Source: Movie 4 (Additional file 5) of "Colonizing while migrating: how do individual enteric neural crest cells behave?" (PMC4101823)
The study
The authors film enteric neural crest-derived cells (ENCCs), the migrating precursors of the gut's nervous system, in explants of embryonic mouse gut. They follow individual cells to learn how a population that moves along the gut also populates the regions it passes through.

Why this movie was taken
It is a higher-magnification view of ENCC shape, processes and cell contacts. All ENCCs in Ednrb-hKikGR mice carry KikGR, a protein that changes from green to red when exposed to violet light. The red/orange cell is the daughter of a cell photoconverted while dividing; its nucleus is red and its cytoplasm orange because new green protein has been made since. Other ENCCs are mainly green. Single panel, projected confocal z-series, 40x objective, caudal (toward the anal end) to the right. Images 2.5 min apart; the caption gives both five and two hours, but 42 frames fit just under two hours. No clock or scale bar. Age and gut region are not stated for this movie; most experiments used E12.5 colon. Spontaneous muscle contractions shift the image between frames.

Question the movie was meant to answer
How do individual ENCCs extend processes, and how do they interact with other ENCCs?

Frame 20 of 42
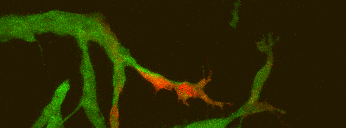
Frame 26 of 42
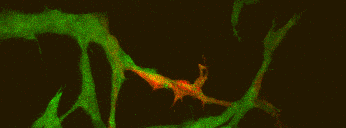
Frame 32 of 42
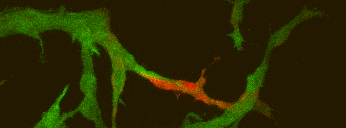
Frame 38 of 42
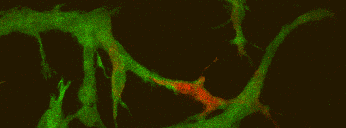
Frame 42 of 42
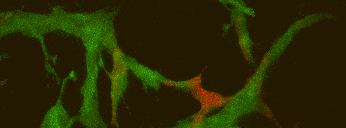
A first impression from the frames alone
Converted KikGR appears in more places than one labelled daughter can explain. Frames: besides the strongly converted pair and the departed spindle, weak converted signal sits in the parent strand corner, the other branch, the far strand and the process above it. A separate converted process also enters from the rostral edge at about frame 27 and comes and goes there to the end; the notes never mention it. Known: conversion during division should mark two sisters, although later divisions can add cells. Inference: there may be several graded converted cells, from stray conversion above or below the target, unequal dilution, or several targets. Transfer of cytoplasm between touching ENCCs is a less likely option. This matters because each process is assigned to a cell using this signal.

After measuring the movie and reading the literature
Several gut cells carry the red tag
Besides the brightly marked cell this film was made to show, at least four other places in view carry weaker amounts of the same red tag; most likely several cells were marked at the start, but the marking step is not in the film and so the cause is untested.

First, what could not be tested. The conversion step of this movie, its z-stacks and an unconverted explant are not available. Why several places are red is therefore inferred; that they are red is seen, in one explant.

The caption names one red daughter cell among green enteric neural crest cells. The first reader proposed that weaker red elsewhere means red does not mark one lineage. My first bleed-through controls were taken from the strand that built the correction, so I repeated the test with held-out strands. These give 0.004, -0.044 and -0.045, and 348 small patches never exceed 0.057. All four named weak or separate sites exceed this: corner and other branch (about 0.2), far strand (0.14-0.26), hanging process (0.16 in 11 of 11 late frames) and rostral-edge process (0.49 in 9 of 9 measurable frames). The strong pair is 0.67 and the departing spindle 0.51.

One correction: the hanging process is not red in frames 14-23 (0 of 9). Red enters it from the top at about frame 30 and reaches its tip by about frame 36, staying at least 13 projected pixels from the strong cell. The edge process comes and goes, and its extent does not follow drift in a weak test.

Transfer between touching cells is not needed to start the weak signal: the far strand is red from frame 1, before contact at about frame 25. But one result goes against me. After contact, local red in the far strand rises at all three guard widths; at 12 pixels its sum goes from 6,507 to 12,429. Movement of red already there toward the contact, or spreading of the strong cell, could do this, and so could some transfer.

The best cause remains direct conversion of more than one cell (about 0.8). The authors often converted several cells on purpose, and 405 nm light converts cells below a target in another system (PMC11520947). Movie 1 gives mixed support: intermediate signal flanks its target, but only 1 of 15 isolated pieces is intermediate. I cannot choose between stray light and extra targets. Descent from one mitosis is not excluded.

The paper's text does not mention these cells; Figure S2B, its picture of this experiment, could not be displayed. The result is a caution: in Movie 4, red alone should not assign a process to one daughter. The paper's claims on protrusion and adhesion do not depend on it. A red outline round a green body in the branch (frames 32-37) is a weak lead only; the ring closes in 2 of 24 frames.

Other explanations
1) Bleed-through or autofluorescence: 0 of 52 held-out control frame-values exceed 0.019, against 0.14-0.49 at the weak sites of Movie 4. About 0.02; the faint far tip (0.13) is less secure, and an unconverted explant was not available. 2) All red cells descend from one converted mitosis: not excluded. Later divisions and unequal synthesis could give graded ratios, and edge process (0.49) and spindle (0.51) match; but the red is in many separate places. No division was tracked. About 0.12. 3) Transfer between touching ENCCs as the main source: about 0.06. Against: far-strand red precedes contact and the early sum is higher or equal (guard 8 px: 11,728 in frames 9-19). FOR it, and against my reading: after contact the local far-strand red rises under all three guard widths, e.g. 12 px: sum 6,507 in frames 25-29, 8,926 in 30-36, 12,429 in 37-42; fraction 0.132, 0.140, 0.156. My earlier statement that there is no step was too strong. Red material already in the strand moving toward the contact, or the strong cell spreading along the strand, would give the same rise. 4) Projection overlap: can dilute or join signals but cannot make red without a red source.

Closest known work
Nearest: PMC11520947 (opened, passages): 405 nm conversion turned not only the target but neurons below it red. Same: off-target conversion by single-photon violet light. Differs: Dendra2, zebrafish neurons, conversion shown directly. Left as new: only that Movie 4 has unreported weakly red ENCCs, a labelling caveat. PMC4101823 (opened): source paper, same line and method, several cells or groups converted on purpose; weakly red cells of Movie 4 not mentioned. PMC2872819 (opened, passages): KikGR converts immediately and very efficiently; no test of off-target conversion in the passages read. No paper on protein transfer between ENCCs was found (titles and abstract openings only).

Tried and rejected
Bleed-through as the source: rejected on held-out strands, after finding the first controls circular. Filopodium of the strong cell feeding the hanging process: projected gap at least 13 px and red moves from the edge. Edge process as drift: no correlation, weak test. NOT rejected: some transfer at the far-strand contact, since local red rises after contact. Not possible: exact count of converted cells; ratio test in Movie 3.

